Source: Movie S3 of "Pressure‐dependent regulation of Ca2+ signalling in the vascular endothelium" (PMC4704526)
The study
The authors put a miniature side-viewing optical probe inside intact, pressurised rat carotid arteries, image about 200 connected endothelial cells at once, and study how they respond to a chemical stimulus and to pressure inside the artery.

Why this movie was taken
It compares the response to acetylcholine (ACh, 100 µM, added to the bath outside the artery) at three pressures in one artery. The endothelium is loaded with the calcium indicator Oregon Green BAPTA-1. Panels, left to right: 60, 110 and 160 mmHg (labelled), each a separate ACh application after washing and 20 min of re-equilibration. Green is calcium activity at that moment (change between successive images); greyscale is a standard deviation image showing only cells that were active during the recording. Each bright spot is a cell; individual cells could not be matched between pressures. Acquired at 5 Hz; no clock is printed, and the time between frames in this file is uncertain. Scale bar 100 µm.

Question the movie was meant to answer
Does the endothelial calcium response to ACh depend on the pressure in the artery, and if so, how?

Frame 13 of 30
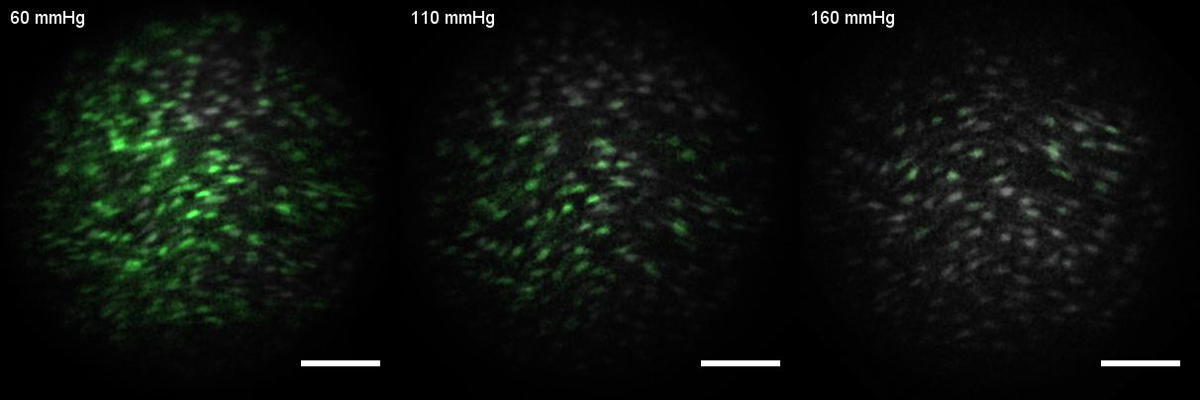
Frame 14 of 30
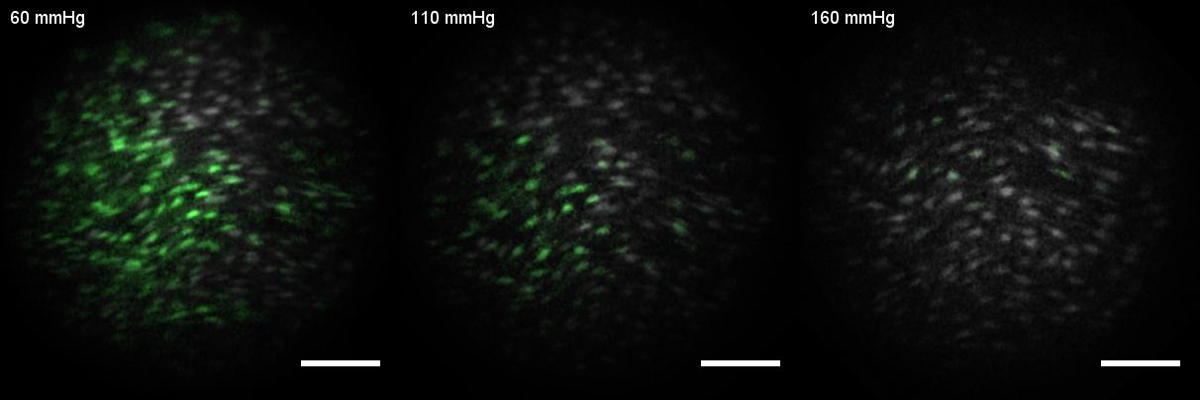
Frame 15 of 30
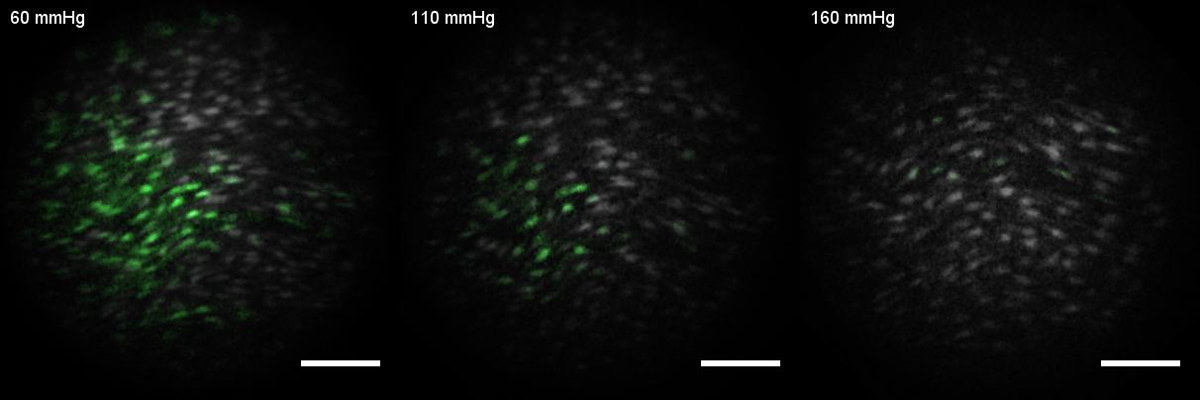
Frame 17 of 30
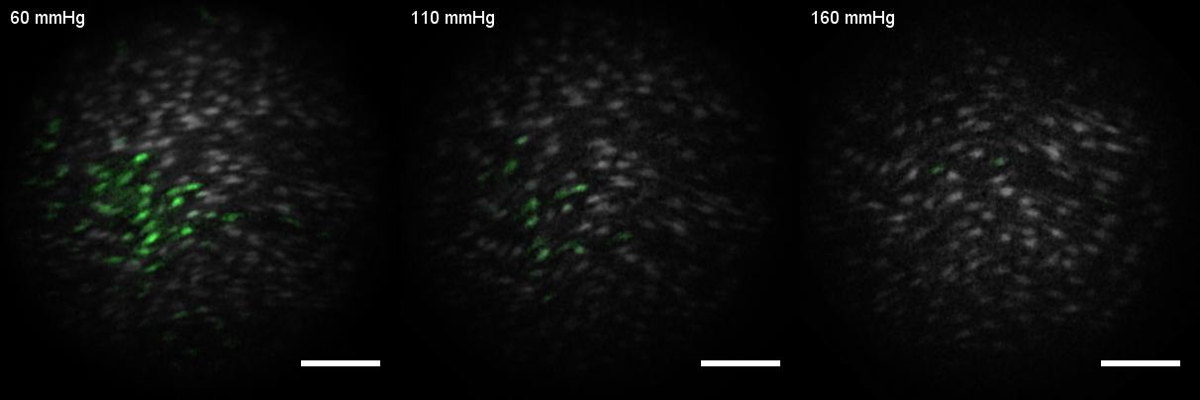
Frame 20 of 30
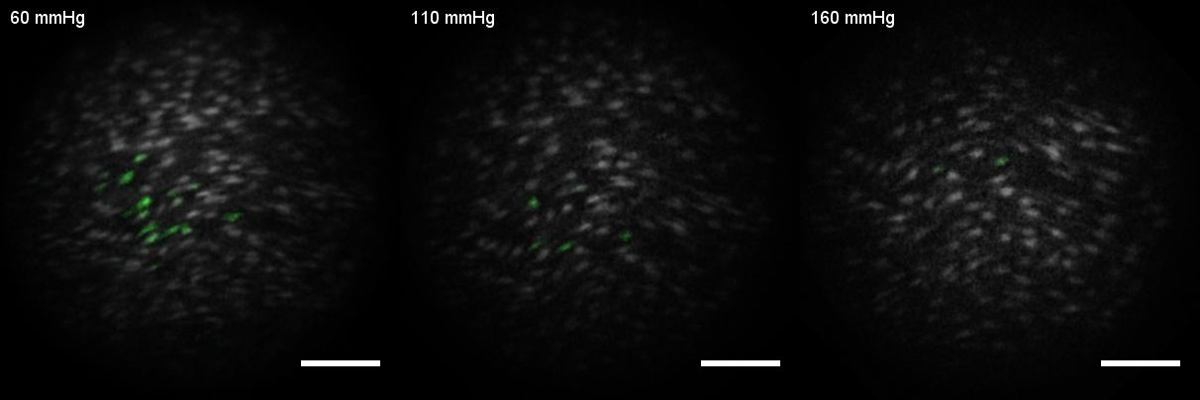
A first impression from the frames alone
The last cells to rise occupy nearly the same places at 60 and 110 mmHg. Frames: by frames 19-20 the few cells still rising at 110 mmHg (a small group in the flank and one toward mid-field) lie at nearly the same positions within the panel as late cells at 60 mmHg, which also have a separate outlying site toward mid-field. This is finer than the shared lagging side already noted. Inference: individual cells, or very small sites, may keep their latency through washing, 20 min of rest and a pressure change, making slowness a lasting cell or site property. The background says cells could not be matched, and with so few cells chance overlap is possible.

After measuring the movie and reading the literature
Artery lining cells keep their timing across pressures
In one rat artery, lining cells could be recognised again after higher pressure had stretched the wall, and most that responded early or late to acetylcholine, including 11 of the 13 slowest, did so again.

When acetylcholine reaches an artery's lining, the cells do not raise calcium together: some start, most follow, a few lag. The first reader noticed that the last few cells rising at 110 mmHg sat near the last few at 60 mmHg and wondered whether slowness belongs to the cell. The paper says individual cells could not be matched between pressures.

What cannot be tested comes first. This is one artery, pressure is confounded with order of application, the other movies hold no repeat application, and receptors were not measured. The cause is therefore open.

The cells themselves can be matched. A simple shift fails because the image stretches along one axis. Allowing about 1.4-fold vertical stretch and gentle curvature brings the 60 and 110 mmHg images into register at 0.87, against 0.2 for controls. Of 157 cells in view, 135 find a partner, against 12-24 by accident; for 110-160 it is 78 of 109.

Between 60 and 110 mmHg timing is strikingly conserved. Across 129 cells rank correlation is 0.95, and 11 of the 13 slowest are shared, where chance gives about one. Against its six nearest neighbours a cell's lead or lag still correlates at 0.90; shuffling neighbours never exceeded 0.21. Close pairs keep their order in 54 of 59 cases. Dropping the late tail, other timing measures and brightness cut-offs do not remove it.

At 160 mmHg conservation is weaker. Only 4 of the 6 slowest cells are shared with 110, and without the tail the raw correlation is 0.41. Distant pairs keep order in only 335 of 472. Yet all 9 cells later than their four neighbours stay later than the neighbour mean, and timing follows the cells, which moved 85 pixels, not the image position (0.01). So fine order outlasts part of the coarse order, arguing against one replayed wave or delivery gradient as the whole story.

The observation is confirmed and stronger than stated for 60-110. The interpretation is partly supported: latency is a lasting property of a cell or its immediate site here. Receptors, the wall beneath and fixed cell connections all remain possible; receptor-linked sensitivity clusters from the same group favour the first.

The source paper says the path was repeatable, and the follow-up shows repeatable waves in three applications. Figures 4-8 show no cell-by-cell ranking across pressure. I found none elsewhere in the passages read. What is new is the cell-level match across pressures. The decisive test is the authors' other arteries and fixed-pressure repeats.

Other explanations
1. Chance overlap of a few late cells: excluded at 60-110 (11 of 13 shared, chance 1.3). <1%.
2. Fixed optical artefact: against, same panel position gives 0.01 and matched cells 0.67 for 110-160. <2%.
3. Brightness or timing-measure bias: against, partial rho 0.95; three timing measures and three brightness cut-offs agree (local 0.80-0.90 at 60-110). The weak early green correlation (0.22) does not carry the result (0.94 without those cells, n=81). <3%.
4. Same outside delivery gradient from the hand pipette: could explain coarse order at 60-110 (trends 0.99), not order among neighbours. About 5% as sole cause.
5. Local wall permeability beneath particular cells: moves with tissue and ACh came from outside; not excluded, no test possible here. About 18%.
6. Repeated wave route through the same cell connections: not excluded. Coarse order shifted at 160 while local order held, which argues against a single replayed wave but not against fixed local links. About 22%.
7. Duplicated data between panels: against, panels differ by anisotropic stretch and 110-160 amplitudes are uncorrelated (-0.06). <1%.

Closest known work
Nearest: PMC4836367 (Wilson 2016; passages read; its figures could not be viewed). Same group and method. Wave progression 'consistent on repeated activations' in three 100 µM ACh applications in one artery (Fig. 6), and clusters of like sensitivity tied to receptor expression. Left as new: matching cells across pressures, ranking each cell's latency, and local order surviving stretch.
PMC4704526 (source, opened): repeatable path in words; matching declared impossible.
PMC5345132 (passages read): same pressure protocol in ageing; matching again called impossible; latency only as population spread.
PMC7538703 (passages read): clustered agonist-sensing cells in obesity; no such test found.
PMC6700393 (passages read): review of heterogeneity; no such test found.
PMC4387530 (passages read): intrinsic and positional variability in cultured urothelium; different tissue.
Others only seen as search results.

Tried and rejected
Rigid registration failed because the image stretches anisotropically. Mirrored, displaced and other-artery controls fell to 0.12-0.20. Direct 60-160 registration was too weak (0.143 against 0.119 mirrored), so that pair was chained through 110 and is not independent. Displaced-match timing controls still give raw rho up to 0.96 at n=12-22 at 60-110 because the coarse pattern is smooth and few cells match; one such control also gave local 0.90 at n=13. I therefore rely on the neighbour shuffle and pair order at full n. Image stretch between 110 and 160 (about 1.3) exceeds the paper's mean diameter change (1429 to 1460 µm, n=3); unexplained, possibly optical, not used.

